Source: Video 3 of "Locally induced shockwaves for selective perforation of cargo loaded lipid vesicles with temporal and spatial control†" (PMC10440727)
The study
The authors focus a near-infrared laser (1064 nm, optical tweezers) on optically opaque, streptavidin-coated polystyrene microparticles (nominal diameter 2.8 µm, containing iron oxide) and study how nearby lipid membranes respond. The membranes are synthetic giant unilamellar vesicles (GUVs) filled with a fluorescent dye, or cultured cells.

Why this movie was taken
It is an example of a GUV made of DPPC, a lipid in the gel phase at room temperature, with 0.1% biotinylated lipid so that microparticles can bind. The vesicle was filled with Alexa 488 in sucrose and placed in glucose solution without dye. Single greyscale panel, apparently widefield fluorescence (60× water objective); brightness reports the dye. Laser power 1 to 5 mW; the moment of illumination is not stated. Playback is ten times faster than real time; the frame interval is not given. Scale bar 10 µm. No clock is printed.

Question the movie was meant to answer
What, if anything, happens to the vesicle's outline and its fluorescence over time when a nearby microparticle is illuminated?

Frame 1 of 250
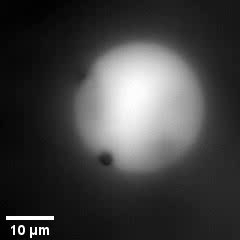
The DPPC vesicle is holding its dye: a closed bilayer separates Alexa 488 in sucrose from dye-free glucose, and the lumen is bright against a dim surround. It is about 27 µm across and nearly round. Widefield signal sums dye through the depth, so the brighter middle mainly reflects a thicker column of lumen. A dimmer sector, about 60° round the rim from the sharp particle, could be uneven vesicle shape or shadowing by something out of focus.

DPPC chains are packed in the gel phase at room temperature and melt near 41 °C, so this membrane should be stiff, with slow lipid diffusion and little capacity to stretch or reseal. A microparticle of about 2.8 µm sits at the rim, dark because it is opaque and undyed; streptavidin-biotin binding probably holds it there, though contact alone does not prove it. A smaller dark notch, about a quarter turn round the rim from the particle in the other direction, may be a second particle out of focus or a local dent.

The experiment asks whether 1064 nm light absorbed by the iron oxide heats the particle enough to melt, perforate or deform nearby membrane. Leakage would lower the lumen signal, while remodelling would change the outline. Neither can be judged from one frame, nor can whether the laser is already on.

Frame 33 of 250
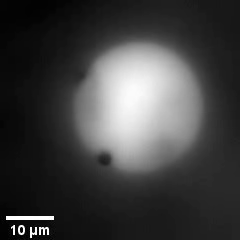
The DPPC vesicle keeps its dye and its outline through this interval, so nothing yet shows the membrane opening or remodelling. The lumen is about as bright as before and the surround has not brightened, which argues against a large, lasting pore. A small or slow leak could still go unnoticed, especially as display scaling may hide modest loss.

The particle holds its place on the rim, shifting by only a few tenths of a micrometre. A free bead of this size would be expected to wander by Brownian motion, so this favours biotin-streptavidin attachment, although an optical trap or the chamber floor could also hold it. The dark notch on one side of the particle and the dimmer sector on its other side also persist. Gel-phase lipid flows and relaxes slowly, so a lasting dent would be plausible, but a stuck second particle fits equally well.

The laser may still be off, or heating may be too weak or too local to matter; these frames cannot separate those cases.

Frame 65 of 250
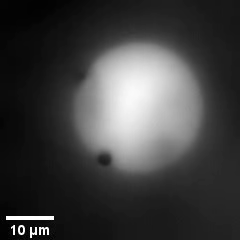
The DPPC vesicle still holds its dye and shape, with no sign of rupture, budding or particle uptake. Its diameter and the flank notch are unchanged, and the particle remains at the same spot on the rim, so there is no visible softening of the membrane around it. The lumen is at most very slightly dimmer and the surround has not brightened; mild photobleaching would explain that as well as a slow leak would.

The dimmer sector beyond the particle, on the side away from the notch, persists. A dye as small as Alexa 488 should mix across an open lumen this size in roughly a second or less, so a lasting concentration gradient is unlikely. More probably, the shell is flattened or indented there, which stiff gel-phase lipid could preserve, or something out of focus blocks light. Without knowing when illumination starts, this stability cannot be read as resistance to heating.

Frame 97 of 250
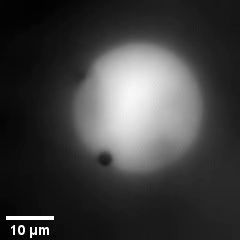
The DPPC vesicle shows no clear response over this interval: it keeps its dye, diameter and outline, and the particle stays at the same place on the rim without being drawn inward or released. The lumen fades by only about 0.05% of its dye signal per frame, at the same steady rate as before and with no step, so slow photobleaching remains the simplest reading. The surround has not brightened either, although a very slow leak would be diluted too fast to show there.

The uneven brightness inside also holds its pattern, including a dimmer flank between the particle and the notch. Freely mixing dye would erase real concentration differences, so these areas probably mark a thinner lumen. In other work, gel-phase vesicles often become faceted or wrinkled as their lipids pack on cooling; a frozen, non-spherical shell would fit, though out-of-focus shadowing is not excluded. Persistent facets would suggest that most of the membrane has not melted, whether or not the laser is on.

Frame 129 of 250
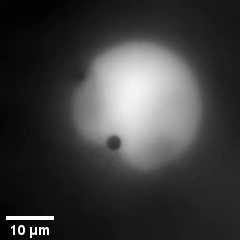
The DPPC vesicle now gives its first clear response: its rim caves in at the particle. The particle creeps about 0.6 to 0.8 µm inward until frame 121, then moves abruptly, fastest at first and slowing, so that by frame 129 it has gone roughly 3 µm farther toward the vesicle centre. It sits at the tip of a dent wider than itself, dimmer where dye-filled lumen used to be, so the boundary has retreated with it.

The abrupt start suggests illumination began or strengthened near frame 121, though the laser is not visible. The rest of the vesicle shifts by a few tenths of a micrometre in the same general direction. Membrane merely drawing itself onto the particle would tend to pull the vesicle the other way, so an outside force on the particle, probably optical, is the likelier driver. Heating may melt gel-phase lipid beside the particle and let the stiff membrane yield, but nothing here reports temperature.

The opposite rim keeps its curvature, and the notch and uneven lumen persist, arguing against whole-vesicle melting. Lumen brightness barely changes, so dye has not drained away wholesale. Some contents could still have escaped: expelling solution lowers volume without diluting the remaining dye.

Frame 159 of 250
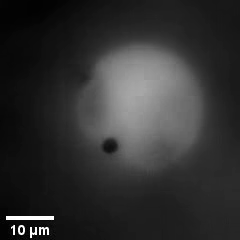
The DPPC vesicle's membrane now fails, apparently in two stages. After frame 129 the lumen starts to fade by roughly 0.4 to 0.7% per frame, about ten times faster than before the dent. Bleaching at its earlier rate cannot explain that; a small leak probably began, though some loss of lumen depth could contribute. Between frames 154 and 155 the loss jumps about tenfold again, to 6 to 7% per frame, leaving about three-quarters of the frame 154 signal by frame 159. The surround brightens slightly at the same time, most on the particle's side, so dye is spilling out rather than excitation falling. The opening is therefore probably in the strained membrane near the particle, although no pore is resolved.

The vesicle keeps its width, so expelling contents alone is not enough: dye is probably exchanging with glucose solution. Stiff gel-phase lipid around the hole would resist closure.

As the fast loss begins, the particle springs back outward by about 1.6 µm within two frames, and the dent partly fills out. The whole vesicle also slides back by about half a micrometre, roughly reversing its earlier shift: the notched flank moves inward while the far rim moves outward. This suggests that the force pressing on the shell was suddenly released, either because the membrane gave way or because the optical force changed.

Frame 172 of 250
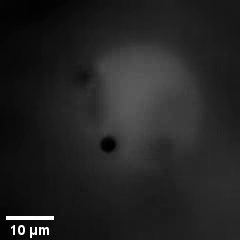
The DPPC vesicle keeps emptying its dye, so the membrane has stayed open rather than resealing. Measured above the final background, the lumen signal falls to somewhat less than half its frame 159 level. It loses a nearly constant 6 to 7% of what remains per frame, as expected when Alexa 488 diffuses out through a hole that neither widens nor closes much while glucose solution enters. The top and far rims barely move, so the shell is not collapsing: stiff gel-phase lipid probably holds it up. In other work, cracks opened by electric pulses in gel-phase vesicles were also irreversible, unlike the pores of fluid ones (PMC5859178). The hole is still unresolved.

The whole lumen fades at about the same fractional rate everywhere while its uneven pattern persists, as expected if dye mixes faster than it leaves and the dim areas reflect shell shape or shadowing. The flank beside the particle is now nearly as dim as the surround.

The particle moves only about half a micrometre, so leakage continues without further indentation. The flank notch now stands out as a dark, rounded body, favouring a second, out-of-focus particle over a simple dent.

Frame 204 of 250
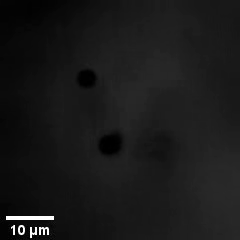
The DPPC vesicle has lost nearly all its dye contrast, so its opening never resealed effectively. The core of the lumen keeps losing about 6% of its remaining dye per frame, leaving roughly 4% of the frame 154 signal by frame 204. A fraction this steady fits Alexa 488 equilibrating with the glucose through a hole of nearly fixed size, with no second burst and no partial closure. Without dye contrast, the rim can no longer be traced, so an intact ghost shell cannot be told from a later collapse. The bound particles barely move sideways, which fits a shell still holding them, though the chamber floor could too.

In a single frame step, between frames 197 and 198, the notch sharpens into a round, opaque body, confirming a second particle, while the first looks larger and two-lobed, perhaps overlapping another. Because both change at once, a focus shift is more likely than particle growth or a membrane event.

Patches beside the particles persist darker than their surroundings as the lumen empties, so shadowing by out-of-focus particles now explains part of the uneven lumen better than the thin, faceted shell I favoured.

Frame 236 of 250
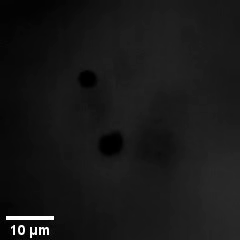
The DPPC vesicle has essentially finished exchanging its contents, with the last faint lumen excess now merging into the surround. That slow fade, without another step, fits the tail of Alexa 488 equilibrating through a hole that stayed open. Bleaching probably adds little, since the sealed vesicle had faded more than a hundred times more slowly. No refilling is expected, because the outside glucose is dye-free and so vast that the escaped dye is diluted away.

The particles stay about 14 µm apart, changing by only a few tenths of a micrometre. Free beads would probably drift independently, so they remain held, by a surviving shell or by the chamber floor. The first particle keeps its two-lobed outline, supporting two overlapping particles.

The shadowed patch beside it persists, slightly broader but no darker relative to its surroundings, after the dye has gone, which supports out-of-focus absorbing material over a thin lumen. Whether the gel-phase shell still stands or has collapsed cannot be seen, because only the dye revealed it.

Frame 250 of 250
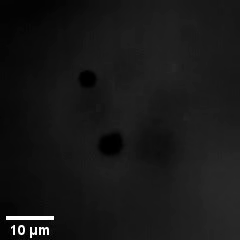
The vesicle shows no further change: its former lumen stays level with the surround, so dye exchange appears complete and no dye-filled compartment remains detectable. Both the single particle and the two-lobed one keep their places to within about 0.1 µm, so something still holds them. A surviving gel-phase shell attached to the chamber floor would do this, but so would particles stuck directly to the floor. The shadowed patches also persist, as expected for out-of-focus material rather than trapped or excluded dye.

Over the whole movie, the DPPC vesicle first dented at one particle, then dimmed faster than bleaching explains while the dent held, then lost its dye through an opening that appeared as the particle sprang back and that never resealed effectively. That order fits a particle pressed into locally heated, strained membrane until it gave way, with stiff surrounding lipid probably keeping the hole open at a nearly fixed size. The hole, the temperature and the laser timing were never visible, so this mechanism remains an inference, and the shell's final shape is unknown.

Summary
The DPPC vesicle is a closed, gel-phase shell separating Alexa 488 in sucrose from dye-free glucose, so lumen brightness reports whether it stays sealed. Timing is by frame number, because the frame interval is unknown. From frame 1 to about 121 the shell held nearly all its dye, fading only about 0.05% per frame, with a particle at its rim that crept under 1 µm inward from about frame 98. From 122 to 129 the rim caved in as that particle moved roughly 3 µm inward, and the whole vesicle shifted slightly the same way. While the dent held, the lumen faded about ten times faster than before, probably a small leak. At 154–155 the loss jumped to 6–7% per frame, the particle sprang back about 1.6 µm, and the dent partly filled out. Dye then drained at a nearly constant fractional rate, with about 4% left by 204 and none detectable at 250, while the far rim stayed in place for as long as dye revealed it. Probably, a force on the heated particle strained softened membrane until it opened, and stiff surrounding lipid kept the hole from closing. Heat, hole and laser were never visible.

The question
The movie answers this partly. What happens to the vesicle is clear: the outline dents locally at one particle (frames 122–129), then the lumen loses its dye abruptly and without recovery (from 154–155, continuing through 172 to 204 and complete by 250). Diameter changes little while the rim can be traced, so the dye loss reflects exchange through a lasting opening more than shrinkage. Bleaching does not explain it: the loss jumps over a hundredfold from the sealed vesicle's rate, and the surround brightens as the lumen dims. That brightening is strongest on the particle's side, so the hole probably lies near the particle, though it is not resolved. In the paper's other DPPC movie, one vesicle likewise empties with little loss of outline while its neighbour keeps its dye, so such loss can be confined to one vesicle. The supplement describes this movie, if correctly identified, as membrane bending after laser illumination; within the frames that link remains inferred, because laser timing and target are not shown and there is no unilluminated control. Whether the empty shell survives is also unanswered.

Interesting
1. The membrane dented some 25 to 30 frames before it opened widely, and dimmed unusually fast in between. A small leak may have preceded failure, with damage accumulating at the softened patch. The order is clear; the cause is uncertain, since a thinner lumen would also dim. Synchronising laser onset with a membrane dye and stepping the power would test whether the delay shortens with heating.

2. The particle recoiled, and the vesicle slid back, as fast dye loss began. Rupture may release strain in the dent, or a change in optical force may move the particle and tear the membrane. Both start between frames 154 and 155, so which came first cannot be told. Faster imaging with laser power recorded would separate these.

3. The hole never resealed effectively, and the nearly constant fractional loss suggests that its size hardly changed. Gel-phase lipid may flow too slowly to close its edge, as with the irreversible cracks of electroporated gel-phase vesicles (PMC5859178), or continued heating may keep it open. I am fairly sure it persisted, less so why. Switching the laser off after opening, comparing fluid DOPC vesicles, and adding a second dye outside later would test this; with the frame interval known, the decay would also estimate hole size.

